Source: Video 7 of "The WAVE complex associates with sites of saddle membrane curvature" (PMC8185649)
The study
The authors use super-resolution microscopy to study how regulators of actin assembly are organised at the plasma membrane and how they shape cell protrusions. The WAVE complex is known to activate the Arp2/3 complex, which nucleates branched actin.

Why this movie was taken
It compares living neutrophil-like cells (differentiated human HL60) with and without these regulators. Three panels: left, wild type; middle, WAVE complex knockout (made by CRISPR knockout of its subunit Hem1); right, Arp2 knockout (lacking a subunit of the Arp2/3 complex). All cells express IRSp53-EGFP (shown in grey), a membrane-curvature-sensitive protein used as a marker of both finger-like (filopodial) and sheet-like (lamellipodial) protrusions. Cells are on fibronectin-coated glass and stimulated with the chemoattractant fMLP (10 nM). TIRF-SIM imaging shows only the part of the cell close to the glass. One frame every 4 s for wild type and every 5 s for the two knockouts; no clock is printed. Scale bar 5 µm.

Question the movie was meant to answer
What shapes of protrusion do cells of each genotype make, how do they change over time, and where is IRSp53 in them?

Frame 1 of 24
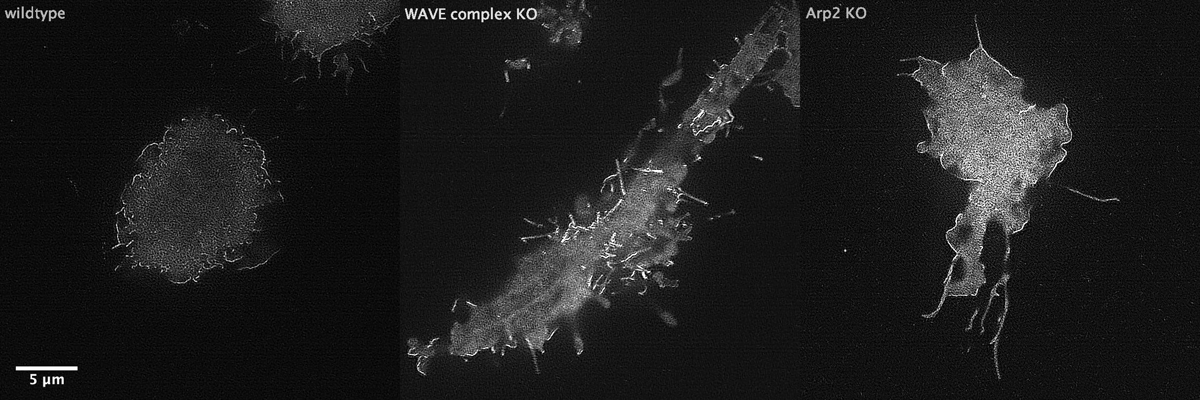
These neutrophil-like cells crawl by pushing their membrane outward with polymerising actin. Normally, fMLP receptors signal through G proteins to Rac, which activates the WAVE complex at the membrane. WAVE then switches on Arp2/3, whose branched actin network pushes out a broad lamellipodium, while bundled, unbranched filaments drive fingers. IRSp53's I-BAR domain favours membrane curved around a protrusion's interior, and in other work it also binds Rac, Cdc42 and actin regulators including WAVE2 [PMC3608619]. The knockouts ask which shapes survive without the activator or without the nucleator.

The main wild-type cell is compactly spread, with IRSp53 in short, curved segments around its rim and few fingers; no single front dominates. A second wild-type cell, cut off by the field edge, does carry many thin fingers, so fingers alone do not mark a knockout. The WAVE-null cell is drawn out into a spindle, its flanks bristling with straight, IRSp53-rich fingers, so finger formation and IRSp53 recruitment do not require WAVE. Dimmer, blurred lobes beside it are probably protrusions lifted off the glass. The Arp2-null cell has a broad body lined by a nearly continuous IRSp53 rim, with concave edges between pointed corners and long, thin strands at its narrow end. Those strands could be filopodia or retraction fibres, since one frame cannot show whether an edge is advancing or withdrawing.

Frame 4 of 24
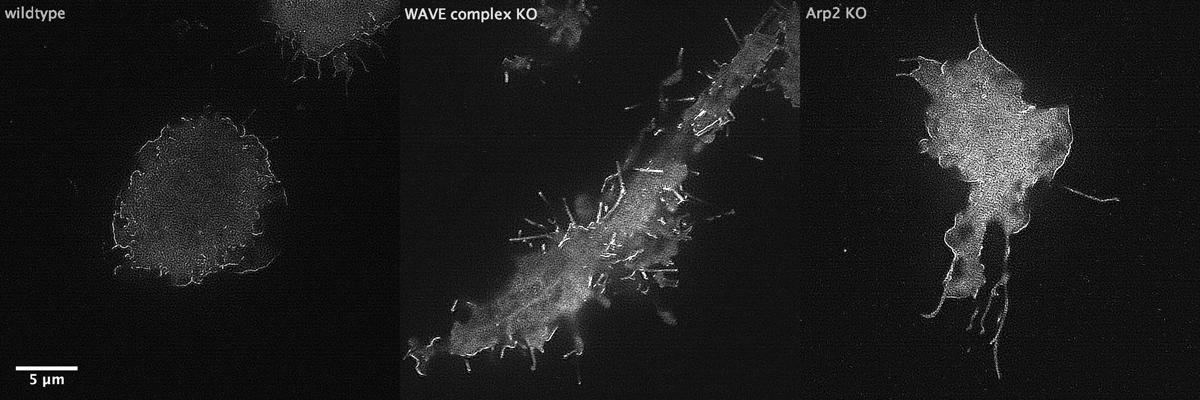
WAVE-null cells are extending individual fingers rather than advancing a shared edge. Over about 15 s, one long finger on the spindle's flank lengthens by roughly 1 µm, mostly in the first 10 s, then nearly stalls. New straight fingers appear beside it and on the opposite flank, while several older ones hold still and the body barely moves. Outward growth at this pace fits filopodia built by polymerising parallel bundles, probably through formins or Ena/VASP, rather than retraction fibres. IRSp53 lines these fingers as they grow, but that does not show that it initiates them.

The wild-type cell spreads slightly over about 12 s, and some short IRSp53 segments give way to longer arcs at its sides, consistent with small lamellipodial patches pushing.

In the Arp2-null cell, the lobed side fills out into a smooth, IRSp53-lined bulge, so an edge can still expand without Arp2/3-dependent branching, perhaps by linear actin or pressure. Its long strands stay nearly fixed, favouring anchored fibres over growing filopodia.

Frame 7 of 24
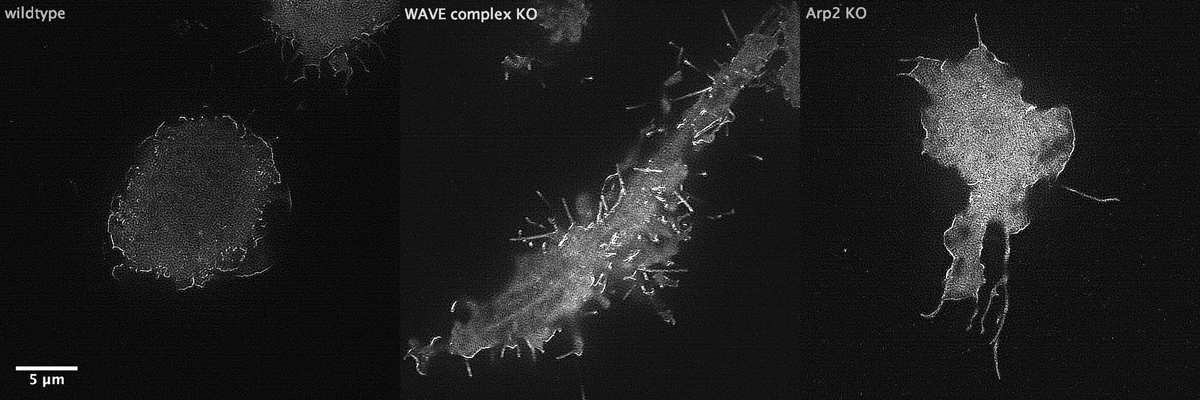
The WAVE-null cell keeps producing fingers one at a time, each on its own schedule. Over about 15 s, a straight finger on the more ragged flank extends by roughly 0.6 µm in the first 5 s, adds a little more, then stops but stays extended. Growth in a burst followed by a pause suggests that each actin bundle's tip machinery is controlled locally. Near the narrow arm, another finger moves its IRSp53-rich tip away from the cell by about 1 µm over the same time, and a long line beside it extends toward the arm at about 0.1 µm/s until the two meet. That line may be a finger growing inward from an outlying lobe, or a shaft settling progressively onto the glass. A blurred outlying lobe near the ragged flank gains sharp IRSp53 detail, probably as it touches down.

The wild-type cell pushes out several sides at once, each by 0.3–0.5 µm in 12 s behind IRSp53 arcs, and its contact area grows by about 6%. It is spreading radially, with no dominant front.

The Arp2-null bulge creeps outward by 0.2–0.3 µm behind its IRSp53 rim, while a dim patch inside it persists, so the membrane there probably stays loosely attached. The flank on the other side of the body begins to move too, advancing about 0.5 µm as a small membrane loop at its corner collapses. Two dim areas in the narrow arm fill in as membrane settles on the glass. The long strands remain anchored.

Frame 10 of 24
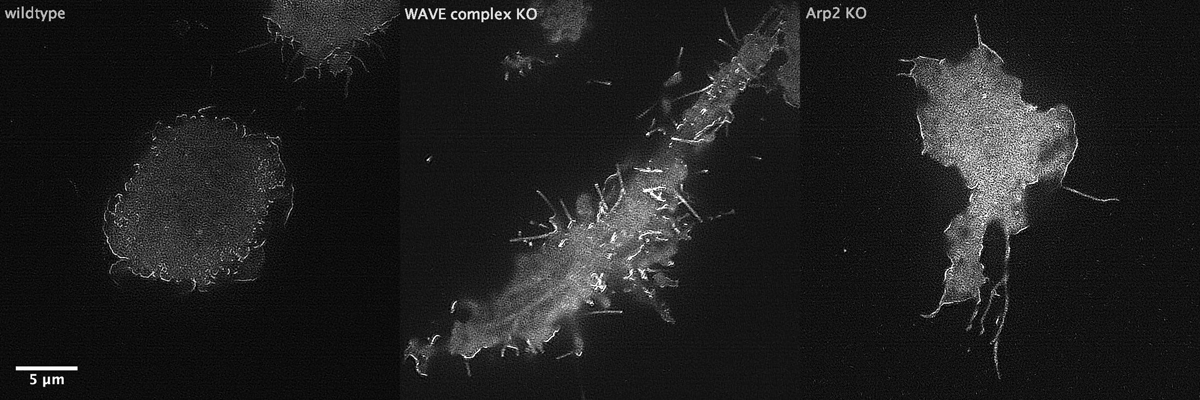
WAVE-null cells can also elongate a finger steadily, not only in bursts. On the lower flank of the spindle, a short finger with an IRSp53-rich tip grows by about 2 µm in 15 s, roughly 0.13 µm/s, and its straight shaft stays lined with IRSp53. Sustained polymerisation at the tip of a parallel bundle would explain this. A finger on the opposite flank lengthens and then pauses, while the ragged-flank finger that earlier stayed extended now fades and looks shorter; it is either withdrawing or lifting out of the TIRF field. IRSp53 also gathers into a rosette of short, curved segments under the body, perhaps small ventral fingers or folds. At the base of the narrow arm, a long IRSp53-lined finger extends across the neck. Only a short stretch of the neck dims while the stretch next to it brightens, so glass contact is shifting rather than being lost along the whole neck.

The wild-type cell keeps spreading on most sides, gaining about 7% more contact area in 12 s. Smooth IRSp53 arcs lead the edge, and on one side an arc sits ahead of dimmer membrane, consistent with a sheet whose margin touches the glass first.

The Arp2-null bulge advances another 0.2–0.3 µm and its lower margin reaches the base of an anchored strand. The opposite flank gains a similar 0.3 µm behind a straight IRSp53 rim. This slow, shared advance is sheet-like although Arp2/3 is missing. The strands stay anchored.

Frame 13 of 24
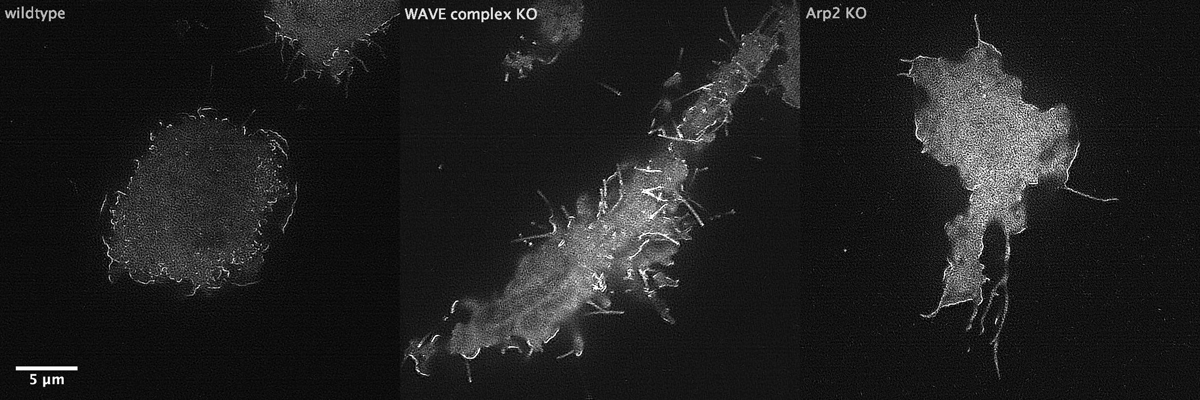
WAVE-null cells are turning their fingers over one by one: some grow while others stall or shrink. A spot on the lower flank elongates into a finger of about 1.5 µm, mostly within 10 s, and meets the finger that had been growing steadily, which has now stopped. On the broader flank, an IRSp53-lined finger extends by more than 1 µm along an arched path. It may be bending against the membrane or the glass, since a slender actin bundle can buckle or be deflected as its tip pushes. A new straight segment also forms beneath the body nearby. On the opposite flank, a short finger shortens slightly, while a neighbour mainly dims, so lifting off the glass remains possible there. The ventral rosette persists, making a passing contact less likely.

The wild-type cell still spreads, adding about 5% to its contact area in 12 s. Several sides move out by 0.2–0.5 µm behind IRSp53 arcs, and in places a second arc follows behind the first, suggesting repeated rounds of edge assembly.

The Arp2-null bulge now behaves as two parts. IRSp53 fades from the upper half of its rim, where the membrane dims, probably because it is leaving the glass. The lower half keeps its sharp rim and moves on by about 0.2 µm. The opposite flank also creeps out by about 0.2 µm. The long strands hold still, without the continual finger production seen in the WAVE-null cell.

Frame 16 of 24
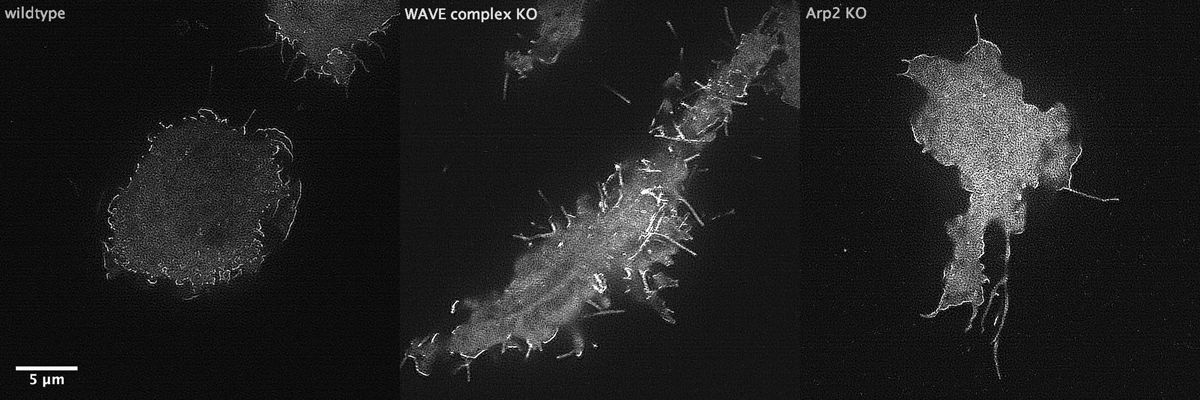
WAVE-null cells continue to build fingers steadily, now partly beneath the body. The arched finger on the broader flank adds about 1.5 µm in 15 s at a nearly even pace (roughly 0.1 µm/s) and straightens as its tip moves outward. Its earlier arch therefore probably reflected a flexible or constrained growing bundle rather than a fixed bend. Next to it, straight IRSp53-lined segments under the body lengthen and are joined by nearly parallel ones. These could be fingers squeezed between cell and glass, or membrane folds aligned by actin bundles; IRSp53 alone cannot tell them apart. On the opposite flank most fingers hold still, but bright tips emerge near the neck and begin moving outward. The ventral rosette persists.

The wild-type cell slows, gaining only about 3% in contact area over 12 s. Small IRSp53 arcs on more than one side still advance by 0.2–0.4 µm as shared fronts, as expected of small lamellipodia, while a dim, weakly attached corner disappears from the contact zone.

The Arp2-null bulge develops a notch where its upper margin has left the glass, while its lower, IRSp53-lined margin moves out by another 0.2 µm. A short spur forms at the base of the anchored strand. At a two-pronged corner, the edge creeps along static spikes and shortens their free length, so these spikes are being overtaken by a sheet rather than retracting. The long strands stay fixed.

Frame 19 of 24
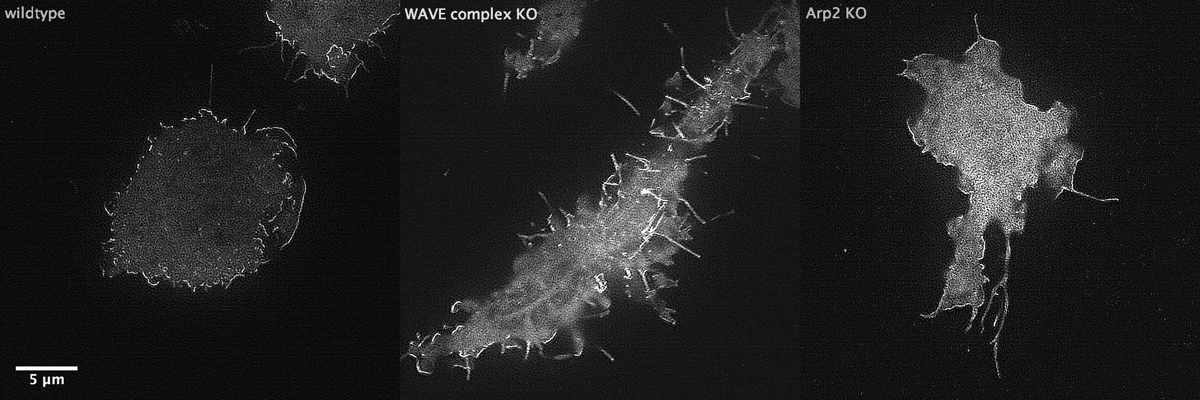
WAVE-null cells grow and withdraw fingers at the same time. On the lower flank, a bright IRSp53 spot moves away from the body by about 1.7 µm in 15 s (roughly 0.1 µm/s), and a faint shaft becomes visible behind it without reaching the cell. It is probably a finger tip advancing along the glass, with its base arching above the TIRF field. Nearby, the finger that had grown steadily and then stopped loses about 1 µm of visible length and curls at its end, consistent with its bundle disassembling or with the finger tilting off the glass. On the opposite flank, the two fingers that had started near the neck each extend by about 1.4 µm at an even 0.1 µm/s. Growth sites therefore shift around the cell.

The wild-type cell pushes one flank out by about 0.4 µm in 12 s behind a long, smooth IRSp53 arc, while its overall spreading has slowed to about 2%. Growth is now concentrated in fewer fronts.

The Arp2-null cell keeps its long strands anchored but not its outline. Its opposite flank advances by about 0.3 µm, and the edge overtakes more of the corner spikes. The notch in the side lobe deepens and the lobe's remaining IRSp53 rim shortens, probably as more of its margin loses glass contact.

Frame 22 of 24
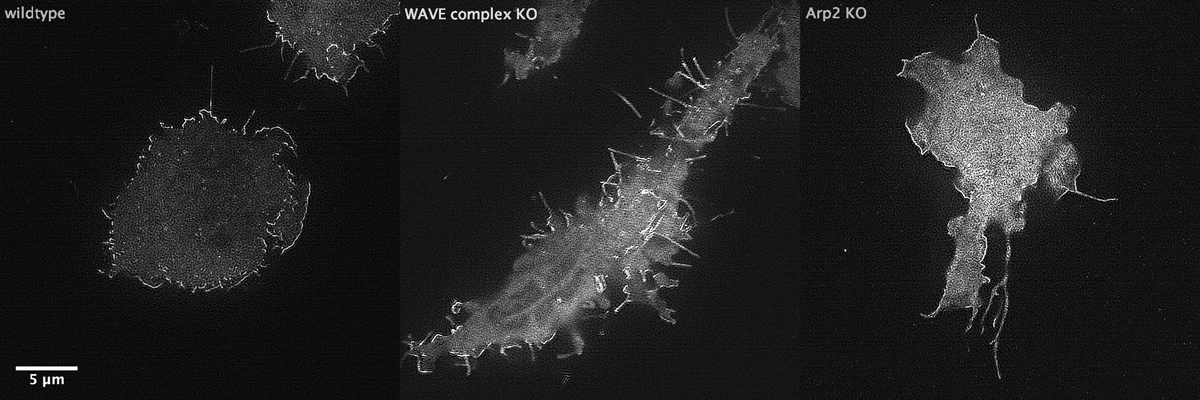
WAVE-null cells keep replacing fingers, and some leave the glass while others grow. Under the lower flank, an IRSp53-lined finger emerges from a cluster of spots and lengthens by about 1.4 µm in 10 s, while its neighbour tilts and its visible length drops by about 1 µm. On the opposite flank, the two fingers near the neck each extend by about 1.5 µm in 15 s at a nearly even pace, consistent with continued bundle polymerisation, and new ones sprout beside them on the narrow arm.

The isolated tip segment beyond the lower flank vanishes within 5 s, leaving only small patches that shift position. It is probably a free finger waving in and out of the TIRF field, so its earlier outward movement may have been partly swinging rather than growth.

The wild-type cell pushes the same flank out by another 0.4 µm in 12 s behind a continuous IRSp53 arc, still as a shared front, while the rest of its margin is nearly still. A thin, straight strand at another margin brightens, so even this sheet-forming cell has a finger-like process.

The Arp2-null cell slows but is not static. A dim seam now separates the side lobe from the body, and the lobe's IRSp53 rim is reduced to a short piece above the anchored strand, whose base the lower margin still pushes past by about 0.3 µm. The opposite flank gains only about 0.1 µm. No long fingers form.

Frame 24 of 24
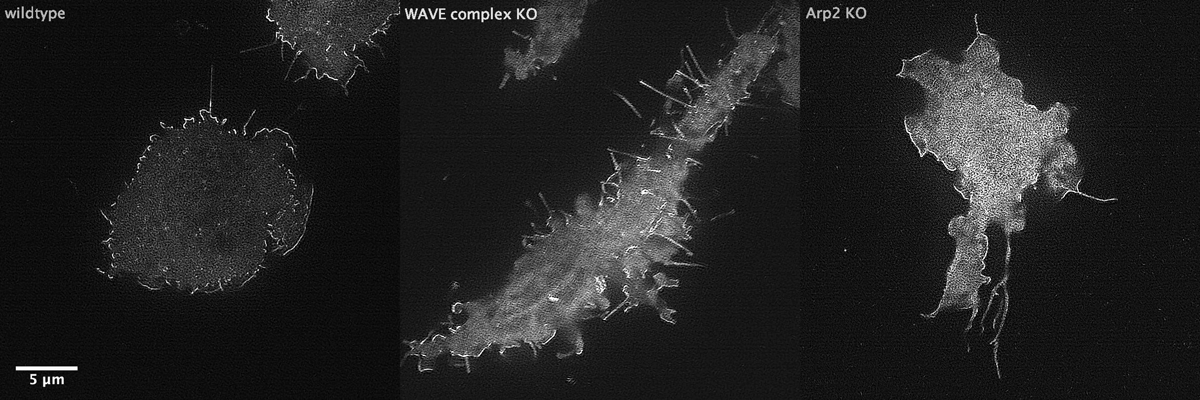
WAVE-null cells keep finger growth and withdrawal going side by side to the end. The lower-flank finger noted earlier extends another 1.1 µm in 10 s, and one near the neck gains about 1 µm, both at a nearly even 0.1 µm/s that fits steady bundle polymerisation, while its neighbour nearer the body stalls. The formerly arched finger now bends at its tip and loses about 0.5 µm of visible length, mostly in the last 5 s, by retracting or tilting off the glass, while the finger beside it extends. A ventral IRSp53 spot stretches into a short bar, perhaps a new finger or fold under the body. The isolated patches beyond the lower flank appear striped, as a structure moving during SIM acquisition would, supporting a free, waving finger.

The wild-type cell advances its flank arc by about 0.2 µm in 8 s as a continuous sheet edge, with little other spreading.

The Arp2-null cell's strands stay fixed. Its opposite flank creeps forward by about 0.1 µm, and at the two-pronged corner the edge has nearly reached the spike tips, which have not moved. In these cells, IRSp53 marks sheet edges and fingers alike, and neither WAVE nor Arp2 is needed for its enrichment at the membrane edge.

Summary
Migrating neutrophils push their membrane out with polymerising actin. WAVE-activated Arp2/3 normally builds branched, sheet-forming networks, while bundled filaments build fingers. The wild-type cell starts compact, with short IRSp53 segments around its rim. Over 92 s it spreads on most sides behind smooth IRSp53 arcs, enlarging its contact area by about 40%, mostly in the first 48 s. Later, movement narrows to fewer fronts; one flank arc advances about 1.5 µm from about 32 s to the end. It also acquires a straight strand about 4 µm long, faint at 48 s and clear by 72 s.

The WAVE-null cell stays an elongated spindle for 115 s. Its fingers grow at about 0.1 µm/s, stall, shorten or leave the glass on independent schedules, so growth sites shift while the body barely moves.

The Arp2-null cell keeps its long strands anchored while its edges creep outward. One flank advances nearly 2 µm in 115 s (about 0.02 µm/s). A smooth side lobe expands until about 50 s. The upper part of its rim then fades and leaves the glass from about 55 s, while its lower part keeps moving. At a two-pronged corner, the edge advances along static spikes and nearly reaches their tips.

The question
The movie answers this partly. The wild-type cell makes mainly small sheets that advance as shared fronts, plus occasional fingers (throughout), although a neighbouring wild-type cell at the field edge bears many thin fingers. The WAVE-null cell makes mostly dynamic, straight fingers (throughout, clearest in frames 7–24). The Arp2-null cell makes broad edges that advance slowly behind a shared rim and keeps static strands (frames 1–24). IRSp53 lines all of these: arcs at sheet margins, finger shafts and tips, and the Arp2-null rim. Its enrichment therefore requires neither WAVE nor Arp2. One main cell per genotype cannot establish typical behaviour, and TIRF hides protrusions above the glass. Without an actin marker, filopodia and retraction fibres remain hard to separate.

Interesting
1. The two knockouts differ, although WAVE acts upstream of Arp2/3. WAVE-null fingers turn over continually, whereas the Arp2-null cell advances slow edges and leaves its strands alone. Earlier work on HL60 cells also saw fingers in WAVE-null but not in Arp2-null cells, and suggested that the fingers may depend on Arp2/3 [PMC6805013]. Alternatively, WAVE may organise edges without Arp2/3: in another movie of this study, WAVE lines the edges of an Arp2-null cell. The contrast is clear here, but its cause is uncertain. Inhibiting Arp2/3 in WAVE-null cells, with many cells scored, would test this.

2. The Arp2-null edge advances between and along static spikes, filling the space between them. Linear actin, pressure or adhesion-guided spreading could drive this. In fibroblasts, losing Arp3 raises FMNL formins and spreading, and formin knockdown reduces that spreading [PMC7882613]. I am confident of the advance and unsure of the mechanism. Imaging actin and adhesions while inhibiting formins or myosin II would help.

3. Straight IRSp53 segments and a rosette form beneath the WAVE-null body (clearest in frames 10–19). By frame 24 the straight segments have largely faded, while the rosette remains, fainter. They may be trapped fingers or ventral folds. I am confident that they exist but not of their identity. Three-dimensional super-resolution or correlative electron microscopy with actin labelling would distinguish them.

